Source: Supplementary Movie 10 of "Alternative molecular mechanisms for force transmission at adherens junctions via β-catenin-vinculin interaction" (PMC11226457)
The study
The authors ask how the cadherin-catenin complex at epithelial cell-cell contacts is linked mechanically to actin, using modelling, super-resolution imaging, laser cutting of junctions and migration assays in MDCK (dog kidney epithelial) cells with normal or reduced α-catenin.

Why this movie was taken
It is one of a set of wound-model assays comparing conditions. Cells grow to confluency around a PDMS block; removing the block leaves a free edge. This one shows MDCK α-catenin knockdown cells with vinculin GFP (the supplement gives Movie 11 the same description). Left: transmitted-light (phase contrast) image. Right: the same image overlaid with particle image velocimetry arrows giving local direction and magnitude of movement; arrow length and rainbow colour show differences in speed. No fluorescence is shown. Frames are 10 min apart, with the clock running from 00:00 to 15:40 h. A scale bar is drawn, but its length is not stated.

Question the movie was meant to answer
How do cells with reduced α-catenin move after the barrier is removed, in what directions, and how coordinated is their motion?

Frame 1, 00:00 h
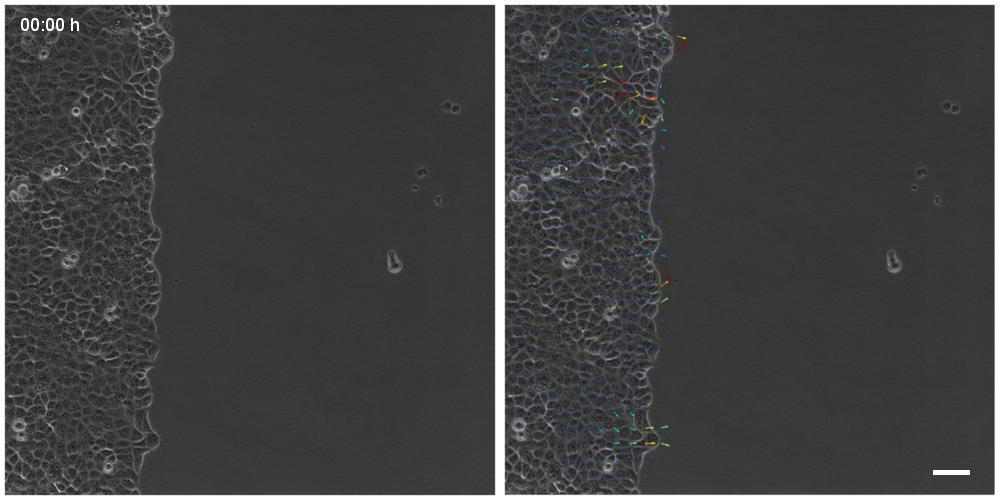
An MDCK kidney epithelial sheet has just lost the PDMS block that confined it, and its border cells now face open substrate. In such a sheet, E-cadherin joins neighbouring cells, and β- and α-catenin couple it to actomyosin. Under tension α-catenin opens and recruits vinculin, which strengthens the link to actin. In normal epithelia, edge cells extend lamellipodia and pull on the followers through these junctions, so movement spreads backward as a coordinated flow. These cells have reduced α-catenin and carry vinculin-GFP, which is not imaged here, so the experiment asks how far direction and speed are still shared when that link is weakened.

For now the cells remain a continuous, tightly packed layer with phase-bright borders, so the knockdown has not abolished cohesion at confluence. The front is nearly straight, with shallow bulges one to a few cells wide and no broad lamellipodia or long fingers. Most of the interior barely moves. Faster motion is confined to a few patches near the edge, the largest reaching several cells back, and mostly points toward the free space, probably an early local release rather than sheet-wide migration. Rounded bright cells on the layer could be dividing or dying; one frame cannot tell.

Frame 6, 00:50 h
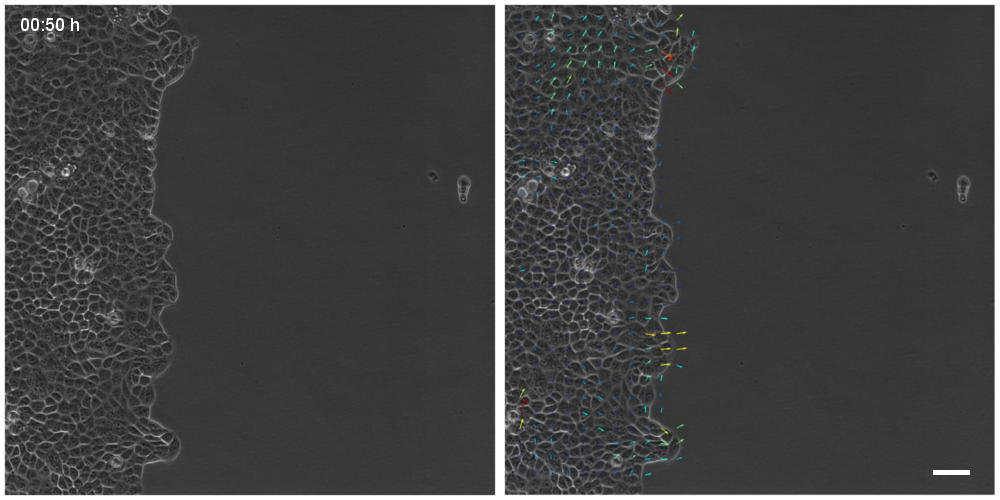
The epithelium is starting to invade the free space from separate sites, with little advance of the border between them. Several shallow bulges have grown into rounded lobes about one to two cell diameters farther out, and flow at their tips points mainly outward. Edge cells there are probably gaining traction through Rac-driven lamellipodia. Cells behind the lower lobes look stretched toward the front but remain attached, so the remaining junctions can still transmit some pull.

Between the upper lobes the border has smoothed and hardly advanced; a contractile actin cable could hold it, but actin is not imaged. Fast arrows running along this border came and went, and may partly reflect ambiguous tracking of a smooth edge. The early fast patch just below the uppermost lobe therefore did not mark sustained release there.

By 00:50, many cells behind the uppermost lobe drift together, obliquely forward and along the edge. Coordination thus persists locally, while most of the interior stays slow.

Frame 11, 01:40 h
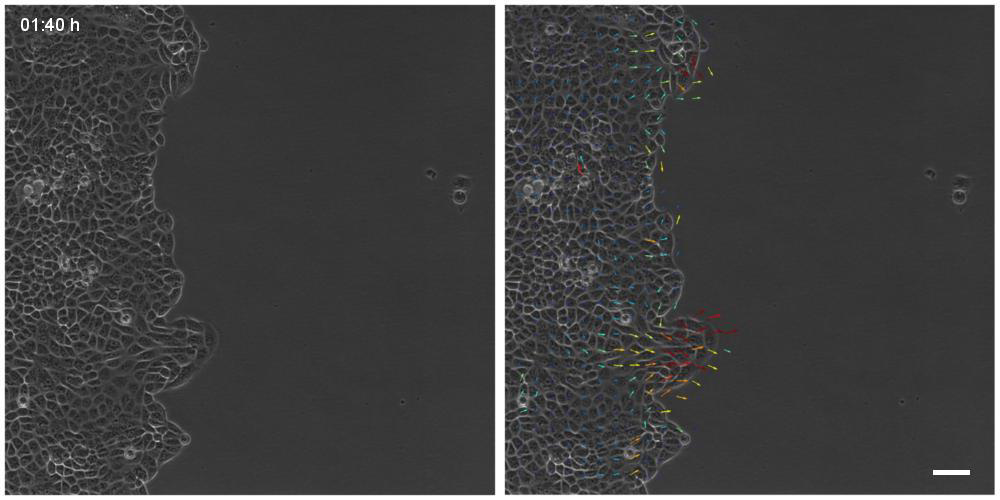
One lobe has outcompeted the others and is becoming a migration finger. The lobe just above the lowest one advanced about three cell diameters in 50 minutes, accelerating after about 01:10, and its front cells now spread a broad, thin lamellipodium. Fast motion began at its tip and by 01:40 extends several cells back, slowing with distance. Followers are elongated along its axis, and cells beside its base move obliquely into it. This order and gradient favour pulling from the front over pushing by crowded cells behind. Remaining α-catenin or desmosomes could carry that pull, although followers may also crawl actively through hidden lamellipodia.

Recruitment stays local. The uppermost lobe widens and advances modestly, the lowest narrows to a point with little gain, and the border between the upper lobes hardly moves. The oblique drift behind the uppermost lobe persisted until about 01:20, then faded, leaving mainly forward motion near the edge, so that broader coordination was temporary.

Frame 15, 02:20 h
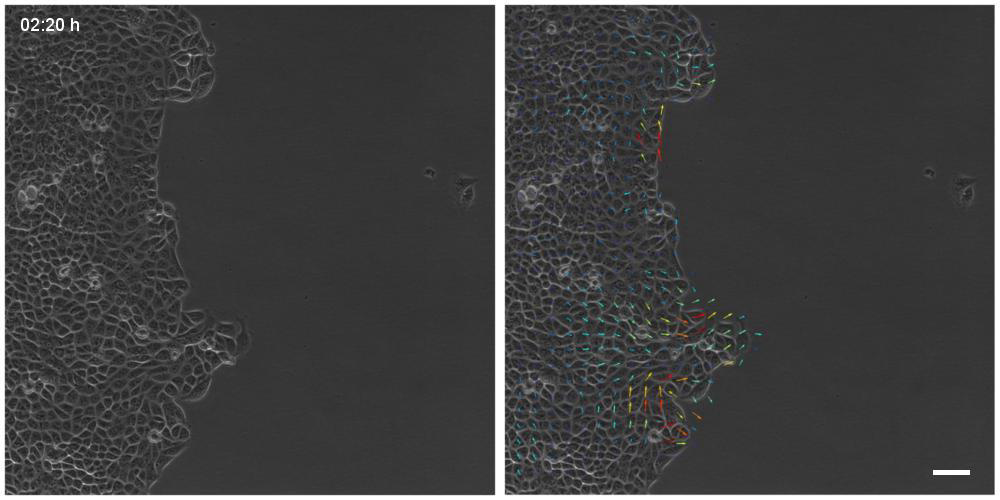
The migration finger is now drawing in cells from its flanks while its own advance slows. Its tip gained another two to three cell diameters, moving fastest until about 02:00; the moving zone then reached deeper into the followers as the peak speed fell. By 02:20 the tip cells were slow and formed a narrow head with a thin lamellipodium, ahead of a lagging shoulder. Bright, rounded cells near the tip may be dividing or losing traction, but neither is established as the cause of slowing.

Cells between the finger and the lowest lobe turned toward the finger's base, moving fast and almost parallel to the border by 02:20. The notch there advanced about two cell diameters, so recruitment is wider than at 01:40. This delayed, converging flow suggests that the remaining junctions still transmit pull, although active crawling toward the finger is also possible.

Elsewhere coordination remains limited: the uppermost lobe advances slightly, and the smooth border below it stays put, where fast edge-parallel arrows are again doubtful.

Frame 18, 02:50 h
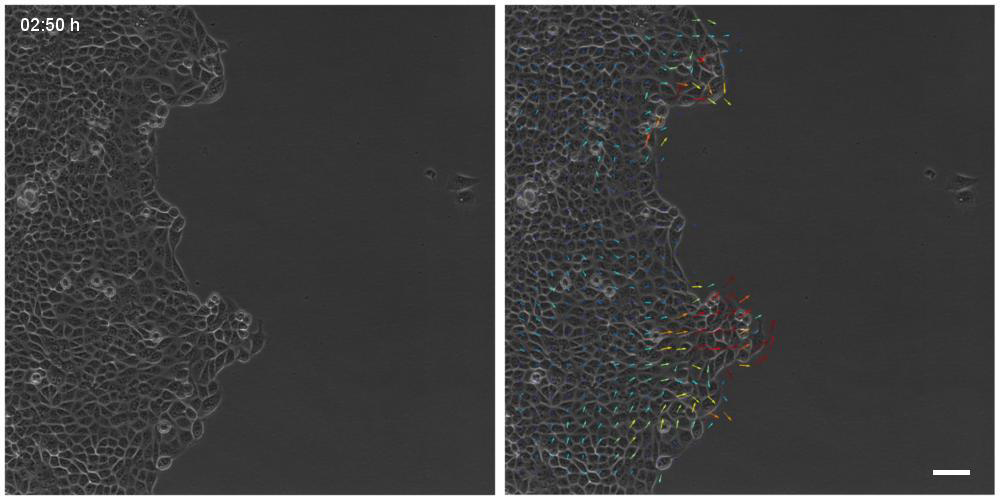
The migration finger is broadening into a multicellular front rather than simply lengthening. Its tip gained only about one cell diameter, while the lagging upper shoulder gained roughly three and is catching up. Below, the notch has largely filled, so the finger and lowest lobe are merging.

Coordination spread widely, then narrowed. At 02:30–02:40 cells on both flanks converged on the finger from many cells back; by 02:50 the upper-flank flow had weakened, leaving the fastest motion in the finger and an oblique drift from below. The weakened junctions probably still share pull over long distances, although synchronized active crawling could look similar. The slowing at 02:20 was only a brief pause, and the finger still advances with several rounded cells at its front.

The uppermost lobe advanced about one cell diameter. Below it, rounded cells appeared by 02:40 and the smooth border became uneven, receding slightly. Loss of edge tension or adhesion could explain this.

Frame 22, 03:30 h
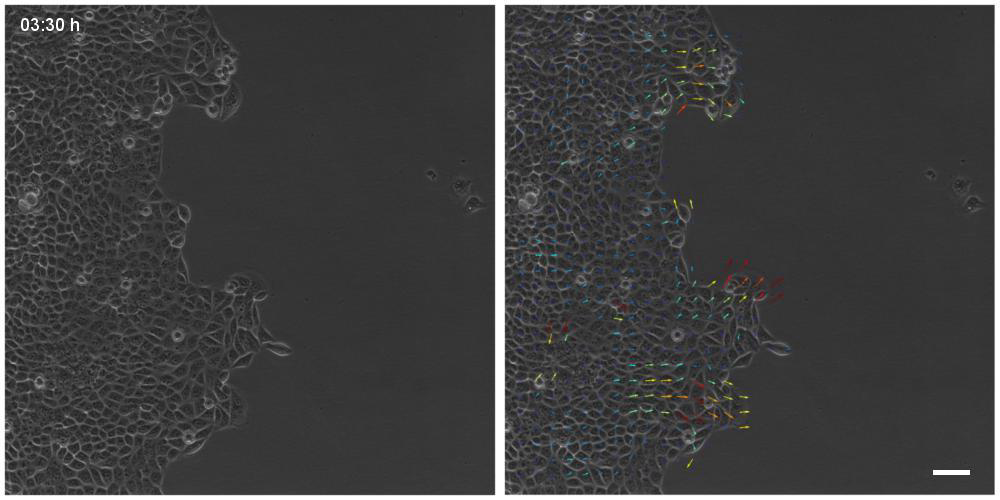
The knockdown sheet's widest movement so far is passing from the finger to its neighbours. At 03:00 cells many rows back, including the upper flank that had slowed, flowed toward the finger. The whole image also shifted slightly outward at 03:00 and back at 03:20, exaggerating the rise and fall. Allowing for that, followers behind the finger slowed from about 1.7 to 0.7 cell diameters per hour by 03:30, while those behind the lowest lobe sped up from about 0.7 to 1.1. Pull through weakened junchtions, shifting between leaders, would fit, as would independent changes in crawling.

By 03:30 three fronts move independently: the uppermost lobe, the finger's upper shoulder, and the lowest lobe with its trailing followers. The shoulder and lowest lobe have spread broad lamellipodia, while the finger's tip has narrowed to a spindle-shaped cell, still attached at its rear and now almost stalled. The finger and lowest lobe therefore have not fully merged, as I suggested at 02:50.

The border below the uppermost lobe has straightened again, so its unevenness was brief; restored edge tension is a plausible cause. On the small bulge farther down, edge cells moved toward the finger at 03:00, then away and became rounder, perhaps recoiling as pull eased.

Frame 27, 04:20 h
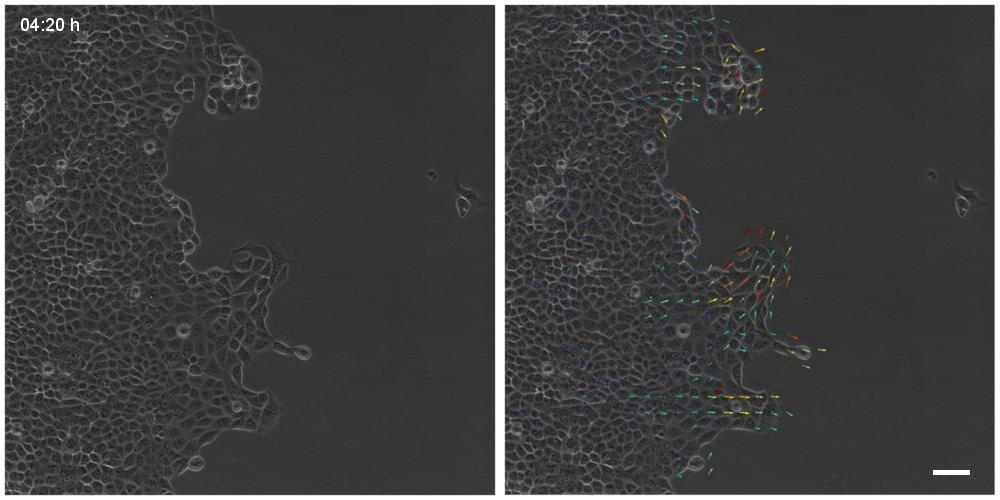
The knockdown sheet is now splitting into streams with different headings, each coherent within itself. The lowest lobe is the steadiest: it gained about two cell diameters straight outward behind a broad lamellipodium, and its followers kept the same direction many rows back, slowing with distance. The finger's shoulder gained a similar distance but turned obliquely along the sheet edge, and its elongated followers realigned with it. Directional cues therefore still pass between neighbours, probably through residual junctional pull, but each leading group seems to steer its own followers.

The finger's tip cell resumed moving, but far less cohesively. It switched between round and spindle shapes, appeared detached at 03:50, and is now rounded ahead of a narrow neck. Weak cell-cell coupling with intermittent substrate grip would explain this, although a thin tether may have persisted.

The uppermost lobe advanced while its front cells rounded and moved in mixed directions. The recessed border below it stays nearly still, keeping the lobes separate.

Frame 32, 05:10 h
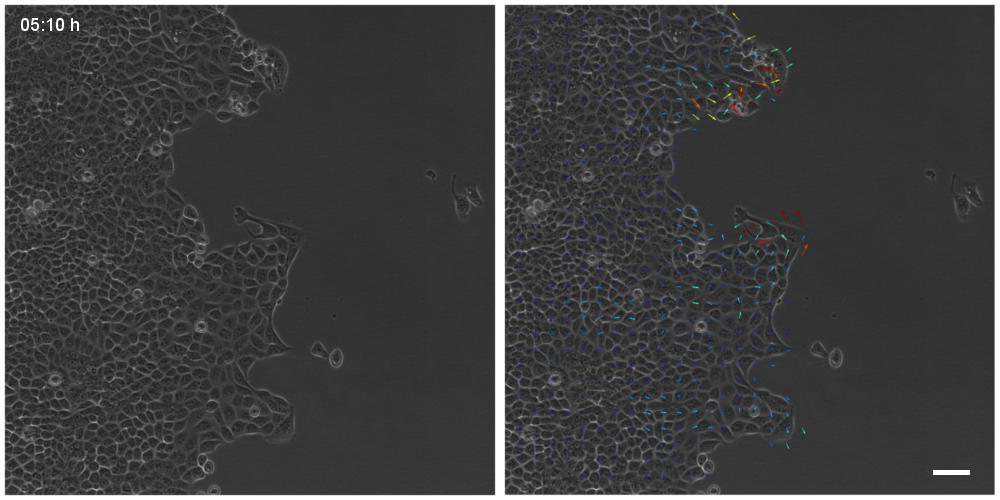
The knockdown sheet's leading cells are breaking away while the rows just behind the edge slow and the deeper followers keep moving. The apparent sheet-wide surge at 04:40 is mostly a displacement of the whole image, since even the stationary cells of the recess moved with it. Allowing for that, cells far behind the finger and lowest lobe drifted outward at a nearly constant pace from 04:20 to 05:10, roughly one cell diameter per hour or less. Flow turned obliquely around the shoulder at 04:50, and within a few rows of the finger and lobe edge it fell two- to threefold by 05:10. Edge traction therefore seems to vary more than the steady drift behind it.

The finger's tip stretched into a thin link at 04:50, then left two cells clear of the sheet by 05:00. Traction probably exceeded the strength of the weakened contacts, although division could have supplied the second cell. Behind them the sheet ends in a point between smooth concave borders, which suggests edge tension.

The uppermost lobe still advances behind a broad lamellipodium, with mixed directions inside it. A shoulder cell now extends backward along the edge, so headings diverge even between neighbours.

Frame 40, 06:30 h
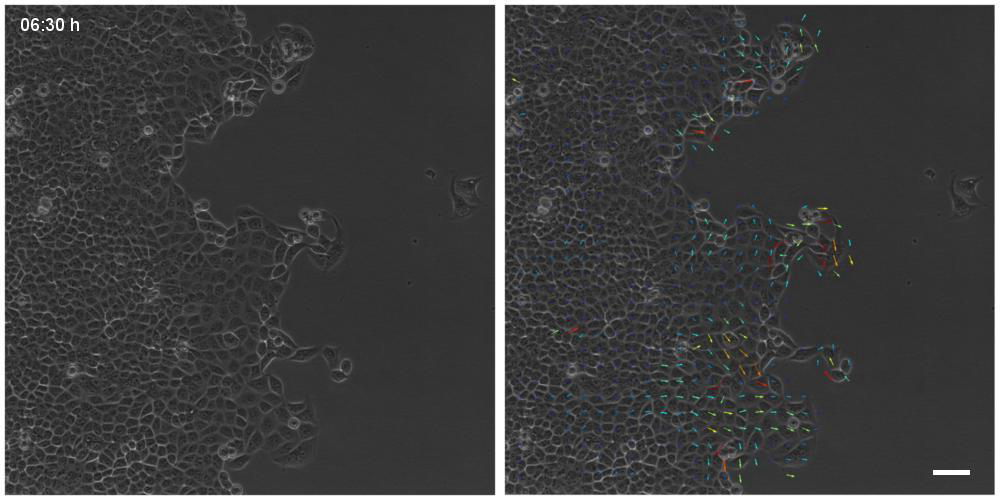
The knockdown sheet is now sustaining one stream toward the lowest lobe. Followers many rows back rose from about 0.7 cell diameters per hour at 05:10 to about 1.7 at 05:40 and still moved at about 1.2 by 06:30, with the cells nearer the front fastest around 06:20–06:30. The lobe broadened, mostly along its lower flank, and the notch above it partly filled. Cells behind the finger, which had drifted toward the shoulder at 05:20–05:40, turned toward the lobe by 06:30. Residual junctions probably pass on pull and direction over this distance, although aligned crawling could also contribute.

Of the two cells lost from the finger, the outer one rounded up at 05:30 and divided at about 05:50, making a group of three. The inner one met a cell extending from the sheet by 06:00–06:10, and the chain remains tenuous, with a narrow gap again at 06:20. The break at 05:10 was therefore reversible, but the new contact barely holds.

The shoulder's backward-reaching cell rounded up, while its leaders turned outward and spread a lamellipodium ahead of a narrow neck. The uppermost lobe gained about two cell diameters, but its rounded cells still move in mixed directions, so leaders and followers remain poorly coupled there.

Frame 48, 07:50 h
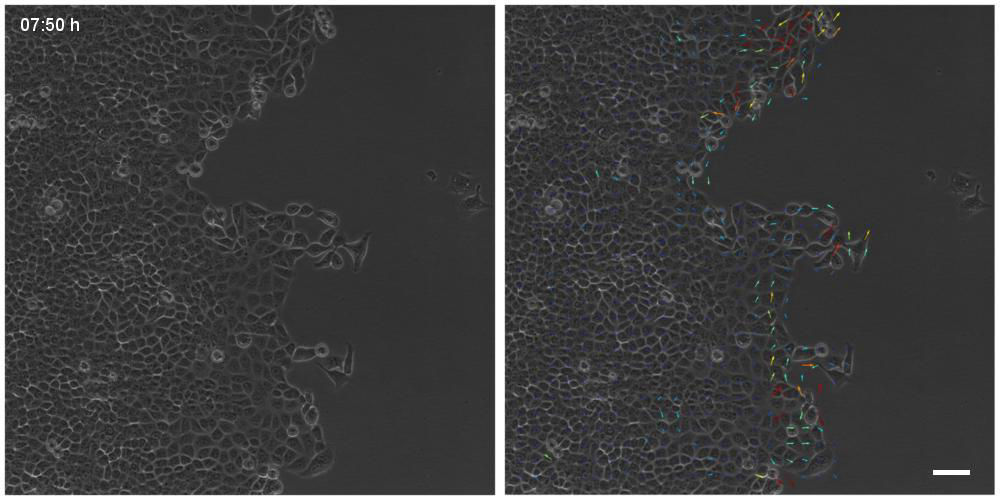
The knockdown sheet's stream toward the lowest lobe is easing gradually, not switching on and off. Followers many rows back slowed from about 1.2 to 0.7 cell diameters per hour between 06:40 and 07:50. The broad outward sweep at 07:40 and the stillness at 07:50 mainly reflect the whole image shifting outward and then back. The lobe's leading edge gained only about one cell diameter, but its lower flank and the notch toward the finger advanced more, so follower movement went into widening the front. Fast arrows at 07:50 run along the nearly stationary border between finger and shoulder, where tracking is ambiguous.

The uppermost lobe now behaves more cohesively: at 07:10–07:20 several rows moved together, obliquely outward along the edge, and the front gained one to two cell diameters. Directions became mixed again by 07:40, while cells below it rounded along the border and some moved backward.

The shoulder's leaders advanced but loosened into strands separated by gaps. The finger's chain parted at 06:40 and touched again by 07:00–07:10. By 07:50 one of its cells had rounded up, probably to divide. Weakened contacts evidently break and re-form under traction.

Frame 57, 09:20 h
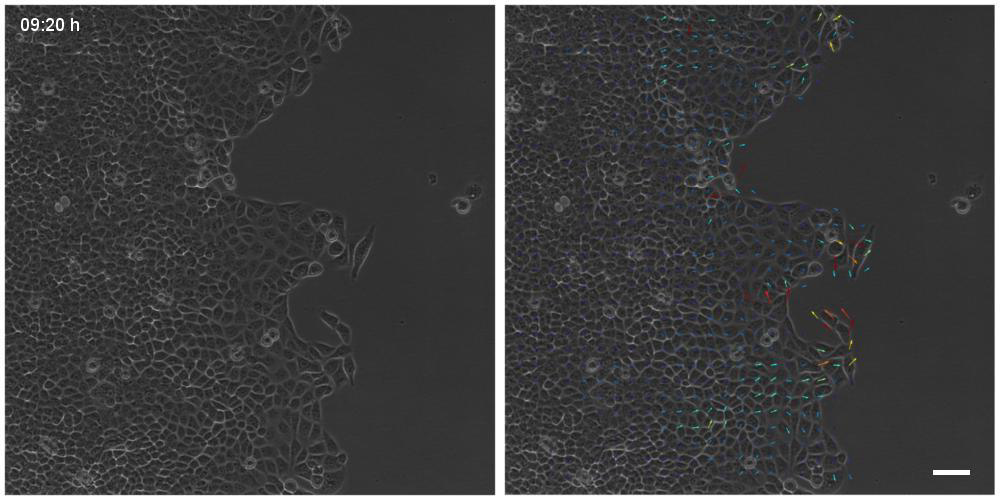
The knockdown sheet is now converting follower movement into frontier advance, filling in behind its leaders rather than launching new ones. Cells many rows behind the finger and lowest lobe kept flowing outward, at roughly 0.6–1 cell diameter per hour, and the stream persists at 09:20. The gap between finger and lobe has largely closed, and the finger's base now rests on a broad sheet. Division added to the filling: the rounded cell in the finger's chain became two at 08:00, and its daughters were built into the base within about 20 minutes. Residual junctions probably keep followers aligned, though parallel crawling remains possible.

Leaders themselves couple poorly. The shoulder's strands compacted into a continuous sheet with a smooth upper border, but its foremost cell has separated as a spindle, so cohesion was restored behind it while the front contact failed. The finger's outermost cells curl backward into the notch, against the followers' heading.

The uppermost lobe surged across many rows at 08:00–08:50, then slowed, gaining only about one cell diameter. The long-stalled recess below it advanced about two, so its hold, perhaps edge tension, is not fixed.

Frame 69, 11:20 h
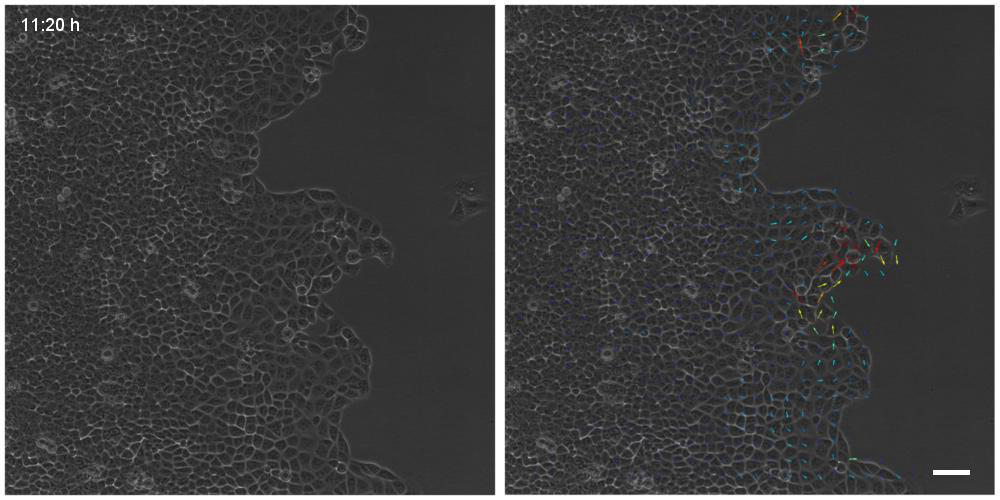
The knockdown sheet is now repairing breaks between its leaders. The finger's backward-curling cells extended as a chain across the notch and reached the shoulder's underside around 10:20, enclosing a cell-free hole that shrank and had filled by 11:20. The backward movement I called poor coupling at 09:20 therefore ended as a bridge. Crawling into the hole or contraction of its rim could have closed it. The shoulder's detached spindle cell had also rejoined by about 10:00, and the shoulder gained about one to two cell diameters, so these weakened contacts can still re-form.

Followers behind the shoulder flowed outward over many rows from about 10:00 to 11:00, then slowed, leaving fast motion mainly along the repaired seam, toward the shoulder tip. The lowest lobe moved fastest at 10:00–10:40, gained roughly two cell diameters, with more at its lower end, then quieted. The uppermost lobe and the recess gained only about one to two.

In the free space, where two isolated cells had long been spread, one that had rounded up divided at about 10:10–10:20 and its daughters had spread by 10:40. The substrate therefore supports spreading and division without contact with the sheet.

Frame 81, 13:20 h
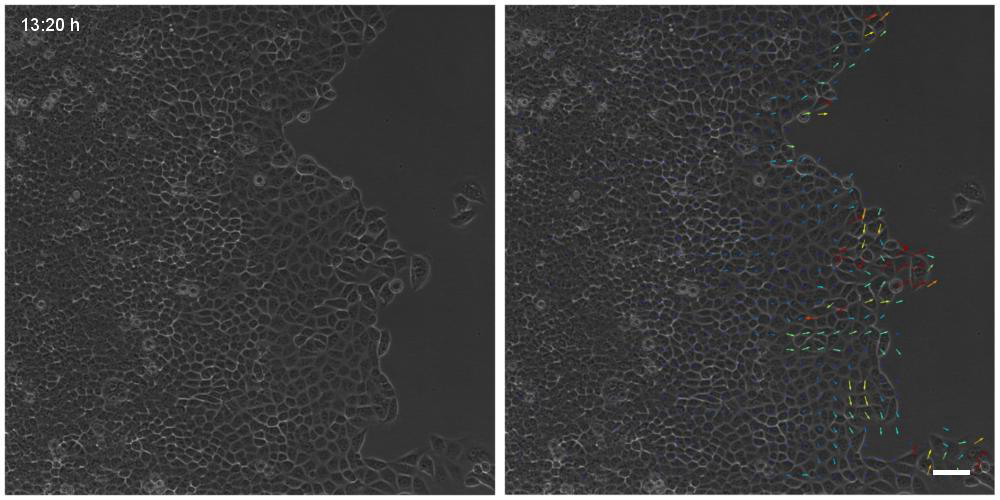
The knockdown sheet is now turning separate lobes into a nearly continuous front, with followers doing much of the filling. From about 12:00 to 12:20, cells many rows behind the shoulder sped up from roughly 0.7 to more than one cell diameter per hour, faster near the edge, and then eased. The broader sweeps at 11:40, 12:20 and 12:40, and the stillness between them, are largely whole-image shifts that carry even the dense rear. The notch between shoulder and lowest lobe advanced about four cell diameters and had largely filled by 13:00, while the lobe gained about two. Recessed cells advanced with the shoulder's upper flank, turning its step into a slope. Residual junctions probably align this movement, though followers crawling into available space would look similar.

By 13:20 headings near the edge vary locally, some backward or along the border, while the rows behind still drift outward. Leaders stay loosely packed: the shoulder tip curled toward the notch at 12:20, then loosened into rounded and spread cells with gaps.

Below the lowest lobe, a thin strand raced ahead by roughly five cell diameters, becoming large, flattened cells separated by gaps. Strong substrate traction with weak neighbour coupling fits, although some cells may have entered from outside the field.

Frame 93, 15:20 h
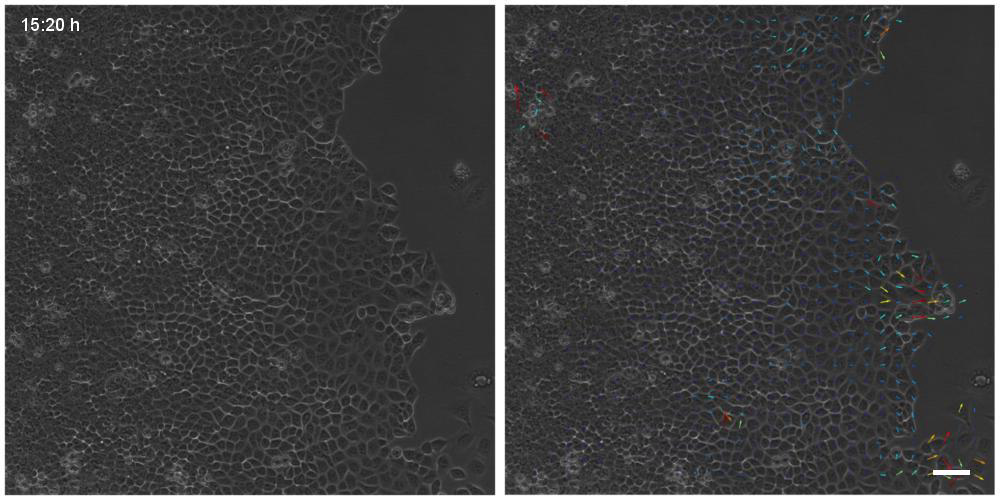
The knockdown sheet is straightening its front by filling recesses while its followers keep a steady outward drift. The long-lagging recess below the uppermost lobe advanced about four cell diameters, most of it by 14:40 as neighbouring cells flowed toward it, leaving a shallow, smooth concave border. Crawling into the gap and contraction of that edge could both contribute. The border between shoulder and lowest lobe gained about two.

The outward sweep across the field at 14:20 is mainly a displacement of the whole image: the dense, normally quiet cells far behind moved with the edge, just after a smaller shift the other way. It is no evidence for a coordinated pulse.

The shoulder tip stalled despite its broad lamellipodium, then advanced one to two cell diameters from about 15:00 as followers converged on it and its front cells compacted into a bright, rounded cluster. Spreading alone therefore did not ensure progress; residual junctions may have helped gather followers. Below the lowest lobe, cells remain gapped and move in mixed directions.

